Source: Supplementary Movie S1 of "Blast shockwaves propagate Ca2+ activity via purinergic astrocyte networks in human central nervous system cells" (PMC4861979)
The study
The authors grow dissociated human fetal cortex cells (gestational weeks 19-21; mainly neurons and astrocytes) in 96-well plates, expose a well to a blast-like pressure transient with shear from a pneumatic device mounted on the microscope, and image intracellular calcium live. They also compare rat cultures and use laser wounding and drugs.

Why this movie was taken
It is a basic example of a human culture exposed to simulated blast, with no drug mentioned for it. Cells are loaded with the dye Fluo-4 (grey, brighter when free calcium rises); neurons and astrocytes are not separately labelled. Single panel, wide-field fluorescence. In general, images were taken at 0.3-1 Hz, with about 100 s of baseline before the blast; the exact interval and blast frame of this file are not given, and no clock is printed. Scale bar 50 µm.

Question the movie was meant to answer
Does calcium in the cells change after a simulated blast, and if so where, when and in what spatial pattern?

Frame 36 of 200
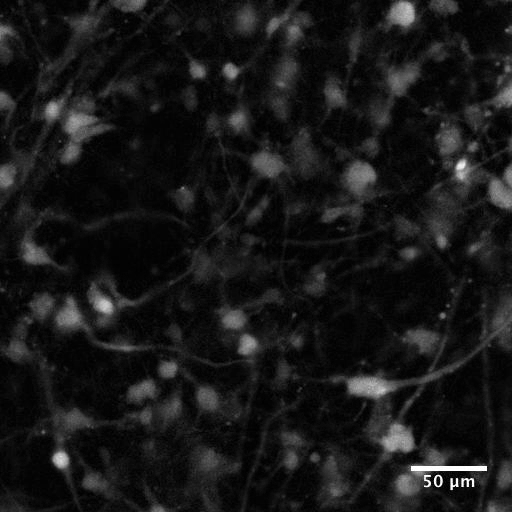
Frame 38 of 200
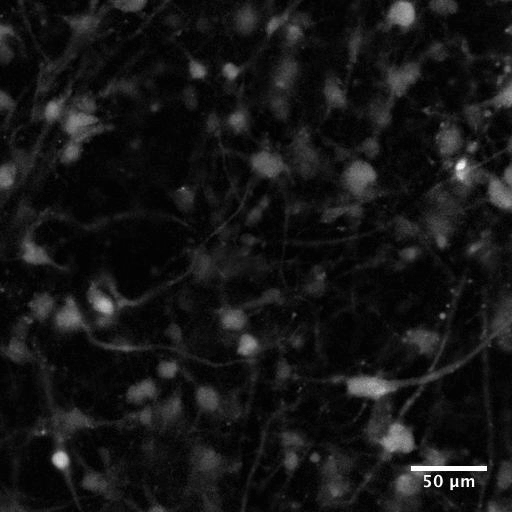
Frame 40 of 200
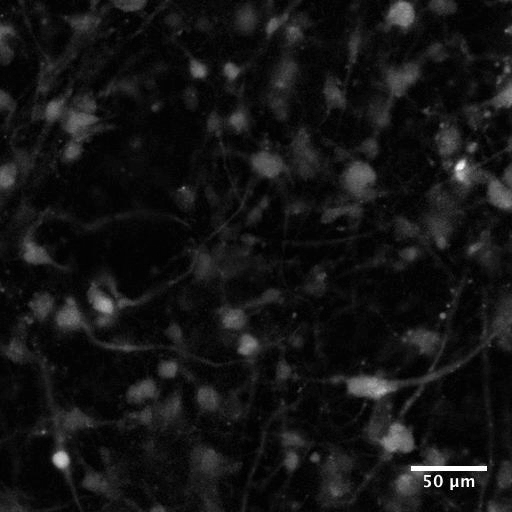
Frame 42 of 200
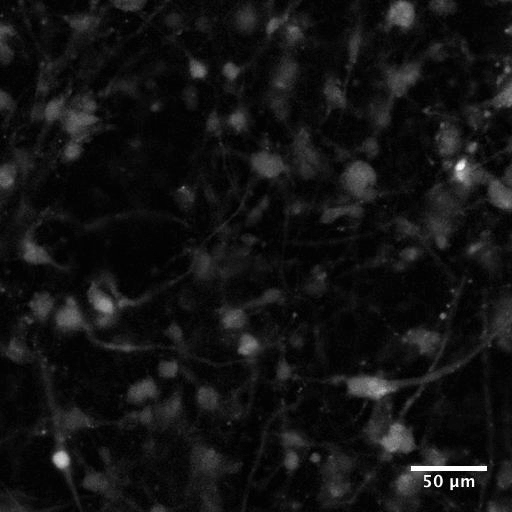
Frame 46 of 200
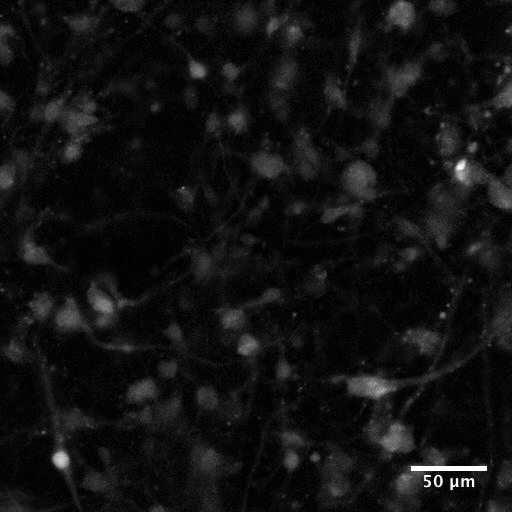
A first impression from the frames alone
Fine processes linking two first responders become beaded during recovery and stay beaded. Frames show: these processes carry a smooth, continuous signal in the main response. From about frames 42-57 they become a row of dots that persists to frame 200, long after the somata return to rest. Because the beads outlast the calcium rise, a structural change (varicosities) is more likely than a calcium signal. Established: mechanical stress can cause varicosities in cultured axons. Inference: shear or the calcium load caused these. The beading emerges during calcium clearance rather than at the peak, which suggests a delayed step such as microtubule loss or local swelling. Caveat: at rest the shafts are almost invisible, and a slightly different focal plane could reveal beads that were already there.

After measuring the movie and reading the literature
One thin cell process beads after blast
After a blast-like pulse on cultured human brain cells, 1 of 36 thin cell processes measured in this movie, lying where the calcium wave began, slowly changed over one to two minutes from a faint, nearly smooth line to a short row of dots and stayed that way to the end, although the paper reports no acute damage.

What cannot be tested comes first. There is no sham well, membrane marker, z-stack or cell stain for this event, so its cause, a true shape change and the cell type remain open.

A thin process runs in an arc between two cells that are among the first to light up after the blast. The first reader said it turns beaded during recovery. A blind survey of the field supports this: 1 of 36 process segments more than doubles its unevenness and keeps it, and it is the reported one. Averaging frames 1-29, the reader's own refutation test, shows a faint, nearly smooth line with slight thickenings. At frame 30 the line is bright and continuous. Then it separates into about four dots. Variation relative to the mean rises from 0.24 to 0.48 and finally 0.54. At 3 s per frame the change is half complete in 1-1.5 minutes and lasts to the end.

Dots roughly double and the longest gap falls to half or less, even when light is summed over a wide strip. But the short gap does not fall and total light rises 10-40%, so this is not clean redistribution, and dye collecting in organelles remains possible.

Focus is the other serious rival. Nearby fixed dots do not change and surrounding spots shift by at most 0.11 log2 in the median, against +0.91 in the box, where 6 of 14 spots double. Against my reading, the dots sit on existing thickenings and three of five were best fitted as a blurred late image, though poorly and with different widths. The paper's Fig. 2 shows the dots after, not before.

The change is narrow. Ten of 20 strongly gained spots fall in 1.8% of the field, but only two are on the traced arc; most of the others cluster by the right soma. The lower process has one dot, present at rest. Another strongly activated process nearby stays smooth, so a calcium rise alone does not seem sufficient (inference). The rat movie gives no repeat: its one flagged segment of 28 is a single brightening swelling.

The best reading is local beading of one process within the patch that responds first. Blast as trigger is inferred from timing in one well. The paper does not mention it; it says no dye loss from acute damage was seen, yet suggests minimal focal damage may start the wave. Fluid-pressure beading of rodent axons is well known. What is left as new is one human-culture example at the wave's origin. Sham wells, a membrane marker, z-stacks and staining would settle it.

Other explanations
1. Dye or calcium concentrated in organelles (for example rounded, calcium-loaded mitochondria) without change of outer shape: about 17%. For: Fluo-4 can compartmentalise (established); total light rises; many new dots lie off the arc. Against: the long gap falls below rest. Not excluded.
2. Very local focus or height shift revealing old beads: about 13%. For: existing thickenings; three of five dots fitted best by blurring the late image (with differing widths, 1.25-4 px, and 25-56% of variance unexplained); drift 0.4-0.8 px. Against: quadrant medians within 0.06 log2, surrounding rings within 0.11; the long gap loses wide-integrated light. A lift of this process alone is not excluded.
3. Stitching or compression: about 3%. Frames are 2x2 stitched with 15% overlap, probably covering this process. Against: almost no other spot gained along that band; Fig. 2 shows the dots independently. Compression steps exist near frames 80, 140 and 190, but growth is gradual.
4. Spontaneous beading that happens to follow the blast: about 2%. The baseline is stable for 29 frames; one well cannot exclude it.

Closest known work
Nearest opened: PMC7886671, review of varicosities induced by fluid puffing in cultured rodent axons: local to the stressed segment, under 5 s in young neurons and slower in mature ones, half recovery over 20 min, TRPV4-calcium-microtubule model. Same: fluid stress, locality, persistence. Differs: sustained puff on identified rodent axons; here one blast-like pulse, mixed human fetal culture, 1-1.5 min to half size. It also cites stretch (about 10 min) and magnetic tweezer (5-10 min) beading. Left as new: one example in a human blast culture, at the wave's origin.
PMC8785443 (opened): puff varicosities in about 5 s; mouse head impact.
PMC7508847 (opened): calcium-rich spheroids after axon injury.
PMC3387147 (opened): same blast device; low probability of injury; passages returned show no process beading.
PMC13101065 (opened): astrocytes after laser shockwave; shape change within 10 min, no beading in passages returned.
PMC12026254 (opened): shock waves on neurons; no relevant match.
PMC7928400 (not opened): laser shockwave and calcium.

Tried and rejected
Duplicate frames: none. A loose spot search (92 gained, 35 lost) mixed in drifting and moving particles and was replaced by a drift-corrected, stricter one (20 gained, 24 lost; late 28 gained, 51 lost): over the whole field spots are not gained overall. Of five hand-traced processes, one beads; the lower, y 243 and loop processes do not, and the diagonal one holds moving particles and was dropped. Beading is not general among early responders: 12 of 199 spots gained on the frame-30 area, only 4 outside the box. Random boxes equal the observed 6 doubled spots in 0.2% of placements, including ones overlapping the real box. Exact conservation of light, claimed in my first version, fails with wider integration. Rat spot gain (346 against 85) is spread widely and confounded by a lasting brightness rise.

